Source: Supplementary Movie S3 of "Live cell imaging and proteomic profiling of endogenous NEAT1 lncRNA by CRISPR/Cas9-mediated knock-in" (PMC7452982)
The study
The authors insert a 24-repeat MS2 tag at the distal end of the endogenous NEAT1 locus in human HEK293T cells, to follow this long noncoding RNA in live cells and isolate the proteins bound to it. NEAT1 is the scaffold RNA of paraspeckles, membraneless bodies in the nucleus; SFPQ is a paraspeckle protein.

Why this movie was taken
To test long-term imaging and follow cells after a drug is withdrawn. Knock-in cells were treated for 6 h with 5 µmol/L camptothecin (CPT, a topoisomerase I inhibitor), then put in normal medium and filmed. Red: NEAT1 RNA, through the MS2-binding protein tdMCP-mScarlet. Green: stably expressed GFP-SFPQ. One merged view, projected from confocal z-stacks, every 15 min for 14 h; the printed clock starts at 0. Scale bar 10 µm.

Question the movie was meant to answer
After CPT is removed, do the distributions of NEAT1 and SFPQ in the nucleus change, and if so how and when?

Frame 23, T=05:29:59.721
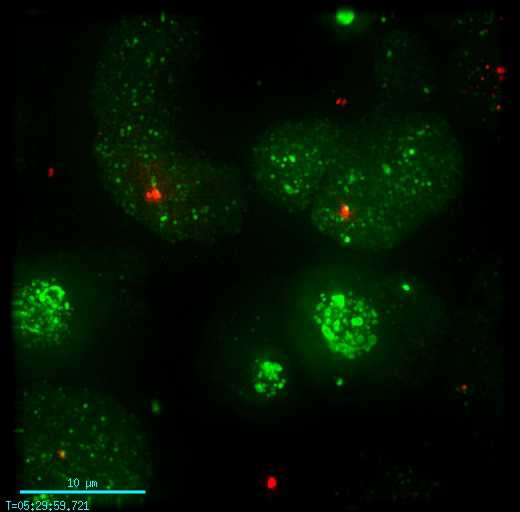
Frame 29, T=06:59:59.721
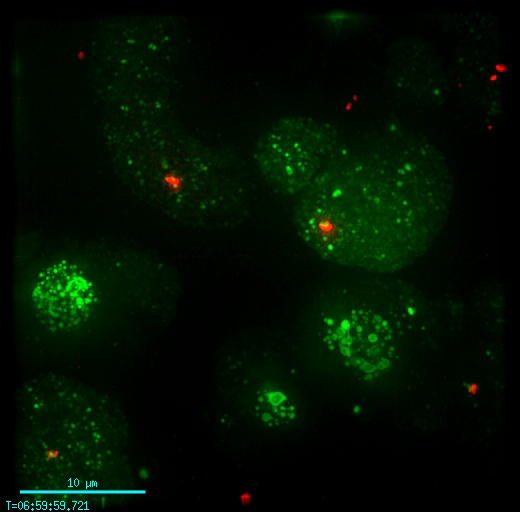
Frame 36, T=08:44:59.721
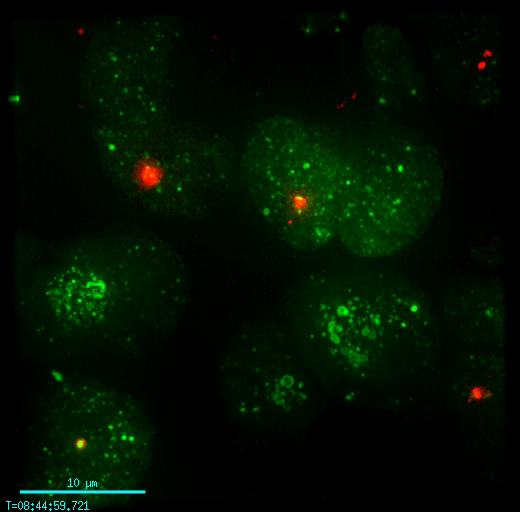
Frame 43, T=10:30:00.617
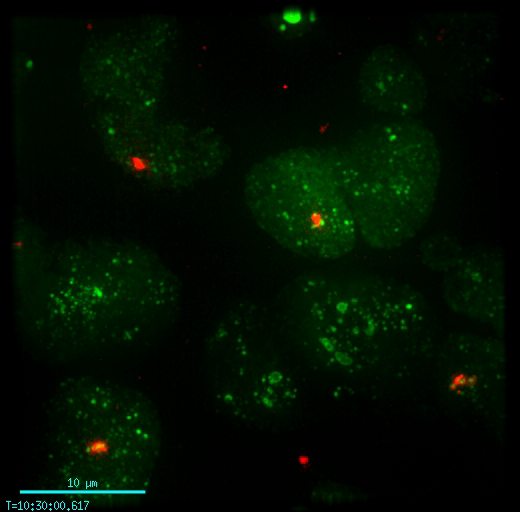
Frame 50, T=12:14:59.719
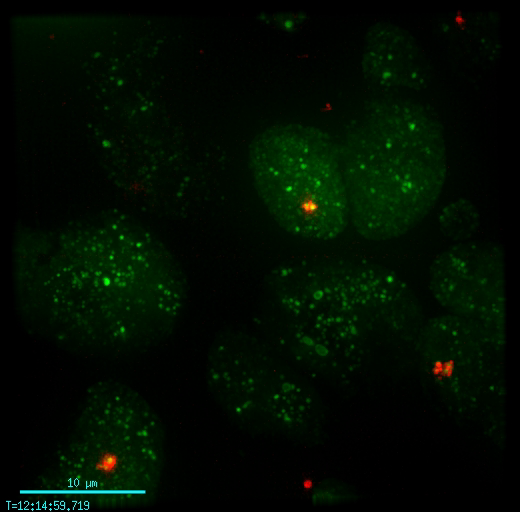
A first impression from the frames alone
Filled SFPQ bodies become hollow, bright-rimmed rings that last for hours. Frames show: droplets and patches that look filled at frames 21-28 appear as rings with dim interiors by frames 28-37. In the slowest nucleus, the solid patch at the upper side of the accumulation (frames 28-31) is a ring by frame 33. In the nucleus left of centre, a cap becomes a ring about 1 µm across (frames 28-29), still recognisable around frames 52-53. A pair of ring-like bodies in the slowest nucleus persists to frame 57 while shrinking and rounding. Their lifetime far exceeds the release time of the fast coats. Inference: SFPQ could coat a second immiscible phase (a nucleolar fragment or another RNA-protein condensate), or drain from the droplet core while a stiffer shell remains. The background describes no such bodies, and no NEAT1 signal is visible in them. Similar shells could also have existed earlier but been hidden by bright signal.

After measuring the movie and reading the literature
A lasting SFPQ ring during drug recovery
In one slowly recovering cell after camptothecin washout, the nuclear protein SFPQ forms a clear ring about 1 micrometre wide that lasts at least 3 hours and then shrinks, most likely a leftover of the ring-like coats the drug itself produces; a change from filled to hollow is not shown.

What failed comes first. The claim that filled SFPQ bodies become hollow is not shown for any of the three bodies followed. The one body that looks filled at first (A, upper patch of the slowest nucleus) sits at 250 of 255 grey levels then, and the body left of centre (L) already has a dim centre when first resolvable. Only L passes a strict ring test: 10 of 29 frames, against 0 of 18 for A and 0 of 8 for the final pair, C. The tests needed for the mechanism (nucleolar markers, photobleaching, raw z-planes) cannot be run on this movie.

What holds is one ring. In the nucleus left of centre, SFPQ forms a continuous rim, about 1.1 µm across, with a centre about half as bright. It is strict in 10 of 14 frames between 31 and 44 (about 3 h), against 2% of 90 other bodies of similar size in the movie and 4% of 102 in untreated cells. It is recognisable to frame 53, shrinking to about 0.8 µm. The thresholds were chosen after seeing this ring.

Image processing was tested. The movies were deconvolved and maximum-projected. Simulated solid balls never passed the strict test (0 of 36 runs), while shells did in 33 of 36. But solid balls deconvolved with too wide a point-spread function show centre dips equal to those of A. The weak rings may therefore be an artefact; L is unlikely to be.

The likeliest explanation is ordinary. The paper's Supplementary Figure S3C shows ring-like SFPQ in cells kept in camptothecin for 24 h, captioned only as relocation to the nucleolus. Early in this movie the large SFPQ accumulations are themselves rim-bright sheets that open into arcs. L is probably a last, small piece of such a coat, exposed as neighbouring SFPQ leaves. That its core is nucleolar is inference, and continuity with a drug-phase ring was not tracked. A vesicle-like or multiphase condensate remains possible.

The text describes only gradual exit from the nucleolus, and Figure 5C's insets follow another cell. Hollow condensates of another protein are known, as is nucleolar relocation of SFPQ and NONO after a topoisomerase poison. Two remembered nucleolar-cap papers could not be opened. What is left as new is the persistence and shrinkage of one small ring after washout: a modest observation.

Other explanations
1. A droplet that hollows, or a vesicle-like or multiphase condensate: 20%. For: A's centre/rim falls 0.87 to 0.67 over frames 32-42 while unsaturated, and bodies round up. Against: 0 of 3 bodies has a demonstrable filled stage.
2. Deconvolution or projection edge: about 5% for L, about 50% for A and C. The movies were Lightning-deconvolved and maximum-projected. Simulated solid balls passed the strict test in 0 of 36 runs and shells in 33 of 36. But solid balls deconvolved with too wide a PSF gave centre/rim 0.72-0.78 in the larger sizes, the same as A's median 0.78, and an earlier simulation gave 0.60-0.84 for solids. So A and C cannot be called hollow. The algorithm simulated was Richardson-Lucy, not Lightning.
3. Chance circle of droplets: 5% for L; against it, the same body is strict in 10 of 14 frames.
4. Clipping: rejected for L; may explain A's filled stage.
5. Static debris: rejected; L moves with its nucleus, shrinks and fades.
Remaining probability (about 5%) is unassigned.

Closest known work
Nearest: PMC7452982 (source; opened). Same cells, drug and protein; Fig S3C already shows SFPQ rings under CPT. Left as new: one ring about 1 µm wide persisting and shrinking during washout. PMC11014278 (opened, passages): etoposide moves NONO, SFPQ and PSPC1 into nucleoli via intergenic antisense RNA; no washout rings in the passages read. PMC11465050 (opened, passages): hollow opto-poly-PR nuclear condensates, about 250 nm, over 500 nm with actinomycin D; different protein, and SFPQ did not condense. PMC5348036 (opened, passages): Pol I inhibition, fibrillarin caps, PSF/NONO; no SFPQ rings. PMC11053584 (opened, passages): NEAT1 shell-core foci, SFPQ relocation under osmotic stress. PMC13001306 and PMC12688062: abstracts only. Recalled and not opened: Shav-Tal 2005 (nucleolar caps containing PSF) and Yasuhara 2022 (transcription-inhibition condensates); ids tried from memory were not in the collection, so novelty against these is untested.

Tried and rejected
Whole-frame ring finder: up to 31 hits per frame among droplet clusters, unspecific (first version gave no output). First manual track of L lost it in frames 26, 30 and 45-50, redone. Red NEAT1 bodies as solid controls were saturated. Centring on the smoothed maximum missed the known ring (0.97), so that test failed its positive case and its control numbers are not used. Far-left ring fit jumped between places; that nucleus is by eye only. The strict test misses one simulated small shell without deconvolution (0 of 3), so failing it does not prove a body is solid.

